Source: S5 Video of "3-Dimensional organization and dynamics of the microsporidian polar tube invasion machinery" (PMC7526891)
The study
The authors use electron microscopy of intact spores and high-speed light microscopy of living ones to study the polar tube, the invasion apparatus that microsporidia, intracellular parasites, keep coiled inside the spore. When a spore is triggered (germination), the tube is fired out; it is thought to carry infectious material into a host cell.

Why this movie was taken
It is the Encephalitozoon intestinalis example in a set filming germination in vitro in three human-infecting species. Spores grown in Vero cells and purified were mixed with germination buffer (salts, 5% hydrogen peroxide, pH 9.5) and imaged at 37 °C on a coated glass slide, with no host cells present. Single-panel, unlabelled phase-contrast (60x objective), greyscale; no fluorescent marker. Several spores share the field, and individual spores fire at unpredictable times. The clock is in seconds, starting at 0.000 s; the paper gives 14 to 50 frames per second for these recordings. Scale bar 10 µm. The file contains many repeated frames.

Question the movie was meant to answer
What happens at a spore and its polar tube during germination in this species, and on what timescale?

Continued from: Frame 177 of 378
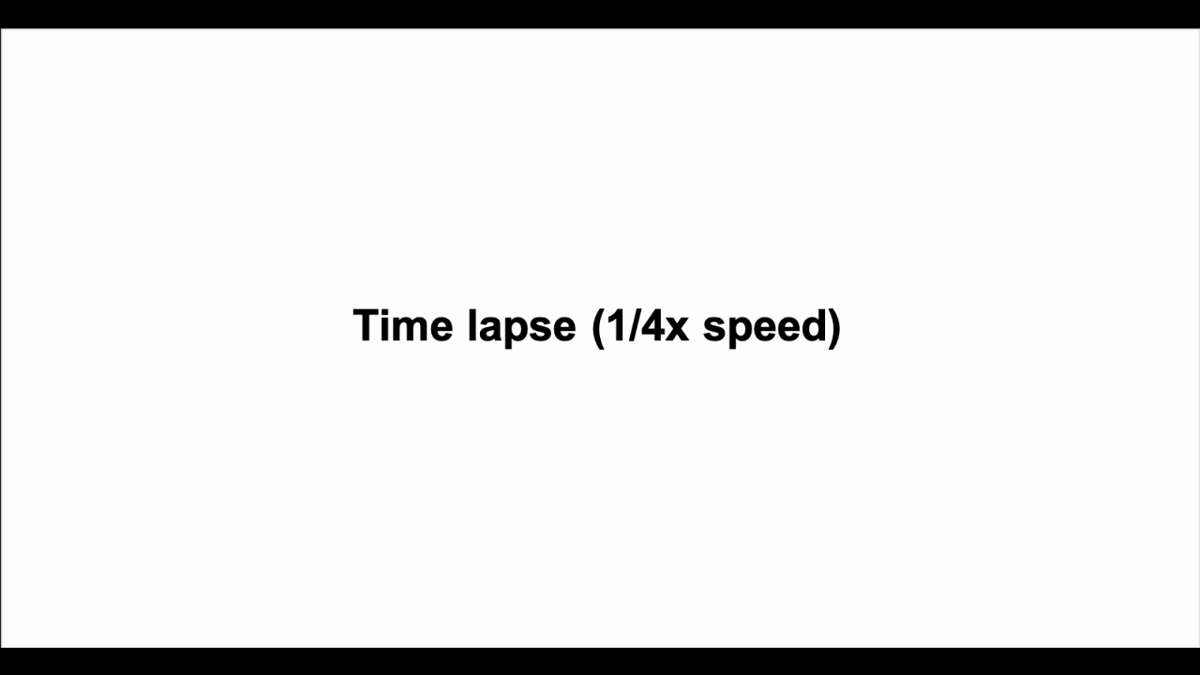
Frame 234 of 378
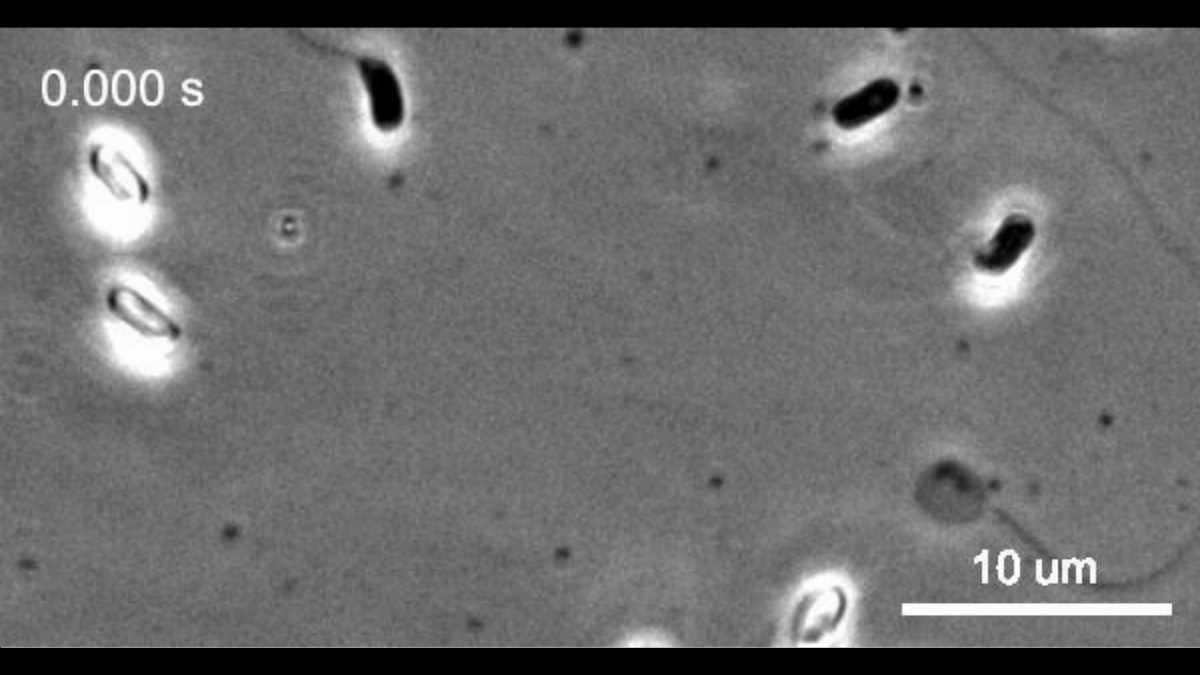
The spores have not recovered or re-armed: the clock is back at 0.000 s, and the same germination is starting again in slowed playback. The left-hand spore that fired is once more refractile and tube-free beside its dormant neighbour, with the same three emptied spores and the older sporoplasm on its filament. This is the same event, so it adds neither a second firing nor finer timing.

The starting state does bear on one open point. The older sporoplasm already holds a denser patch near one edge, within a paler, smooth-edged body. The new sporoplasm later kept a similar patch as it faded, so compact material, perhaps a nucleus, may be a normal feature of released sporoplasm rather than a sign of damage. The patch therefore says little about rupture; the stronger evidence is the abrupt loss of contrast seen in the first pass.

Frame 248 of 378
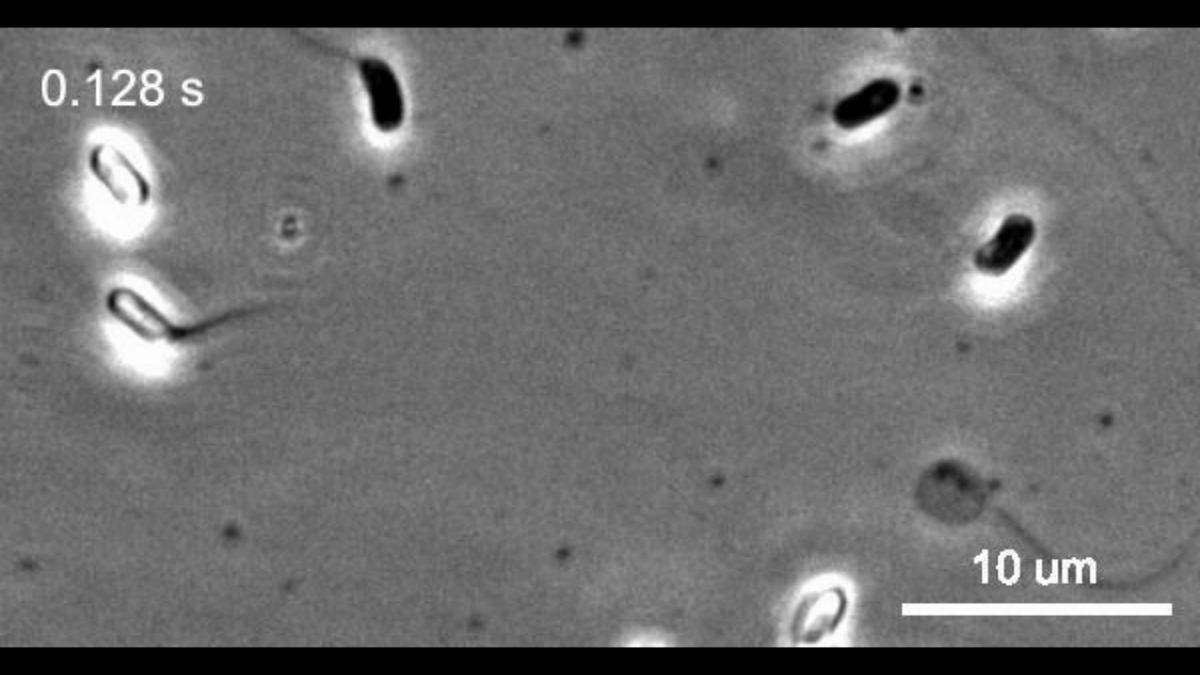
The replay returns to the first firing step: the lower left-hand spore is quiet through 0.096 s, then has about 4 µm of polar tube outside by 0.128 s. This is the same event, so the abrupt onset and the minimum speed near 120 µm/s stand without independent confirmation.

The spore does show one feature I had not noted. A small dark spot already sits at the pole where the tube will exit at 0.000 s, and it stays much the same until firing. It may mark the apical anchoring region or a wall already partly opened. The dormant neighbour's outline is also darkest toward one end, however, so tilt or an edge effect of phase contrast could produce it. Because it does not grow, it gives no visible countdown, and any slower priming probably happened before the recording began.

At 0.128 s the tube is darkest at this pole. The spore keeps its size and is still refractile, but its interior has already dimmed by about a quarter, so emptying or dilution starts with the first tube although most contents are probably still inside. The neighbour remains unfired.

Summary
An *Encephalitozoon intestinalis* spore stores its drive and its coiled polar tube behind a stiff wall, then spends both in one burst. Under the peroxide and alkaline trigger, one spore is quiet until 0.096 s and has about 4 µm of tube outside by 0.128 s. The tube grows at roughly 200 to 260 µm/s, reaching about 26 µm at 0.224 s and 37 µm by about 0.29 s, then visibly stops. Its older curves stay in place while length appears distally, as eversion predicts. The spore dims from the first step of firing and turns phase-dark without shrinking, so buffer probably replaces its contents. By 0.352 s a compact body, probably sporoplasm, has appeared beyond the tube's visible end, and the tube has lost half its contrast and shortened very slightly. This body rounds and swells rapidly to 0.416 s, swells more slowly to about 0.74 s, then abruptly loses density. The drained tube remains attached at 1.152 s, and the neighbouring spore never fires. The slowed section repeats this event.

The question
Partly answered. For one spore the sequence is clear: abrupt tube exit (frames 123 and 248), extension for roughly 0.16 to 0.2 s with the spore darkening (124 to 127), a short pause, and cargo outside within 0.19 to 0.26 s of the first break (129), followed by rounding, slow swelling and sudden fading (131 to 152). Elongation, stasis and cargo emergence, all in under 0.5 s, is what a review reports for this species (PMC10381864). Wall rupture, pressure build-up, eversion and cargo moving inside the tube are not resolved at 32 ms per image. The tube's end is hidden beside an empty spore, so final length, the slowdown and the exit point are uncertain. One event cannot give the species' typical timing, and the replay adds no repeat.

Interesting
1. The spore darkens throughout firing while its wall keeps its shape. In the paper's incomplete germination of the same species the spore also darkens although no cargo emerges, so darkening does not require delivery. Rapid water entry may replace departing contents and help drive them out; that cause is a guess. Test: vary external osmolarity or block water channels, measuring darkening and tube speed together.

2. Before delivery the tube is darker in its outer half than near the spore; when cargo appears, the whole tube pales. In the incomplete event much of the tube stays dark. Cargo may therefore gather in the far part of the tube and wait for the tip to open. I am fairly confident of drainage, less so of what fills the tube. Test: label nuclei and sporoplasm membrane, and film at 1,000 frames per second or more.

3. The new sporoplasm swells steadily with its total contrast nearly constant, then loses about a quarter of it within 0.1 s as its dense patch shifts to the margin, whereas the older one is unchanged. Rupture of an overfilled membrane is likely; tilt or drift of this one body is not excluded. Test: record focal stacks with a membrane-impermeant dye, varying peroxide and osmolarity after release.

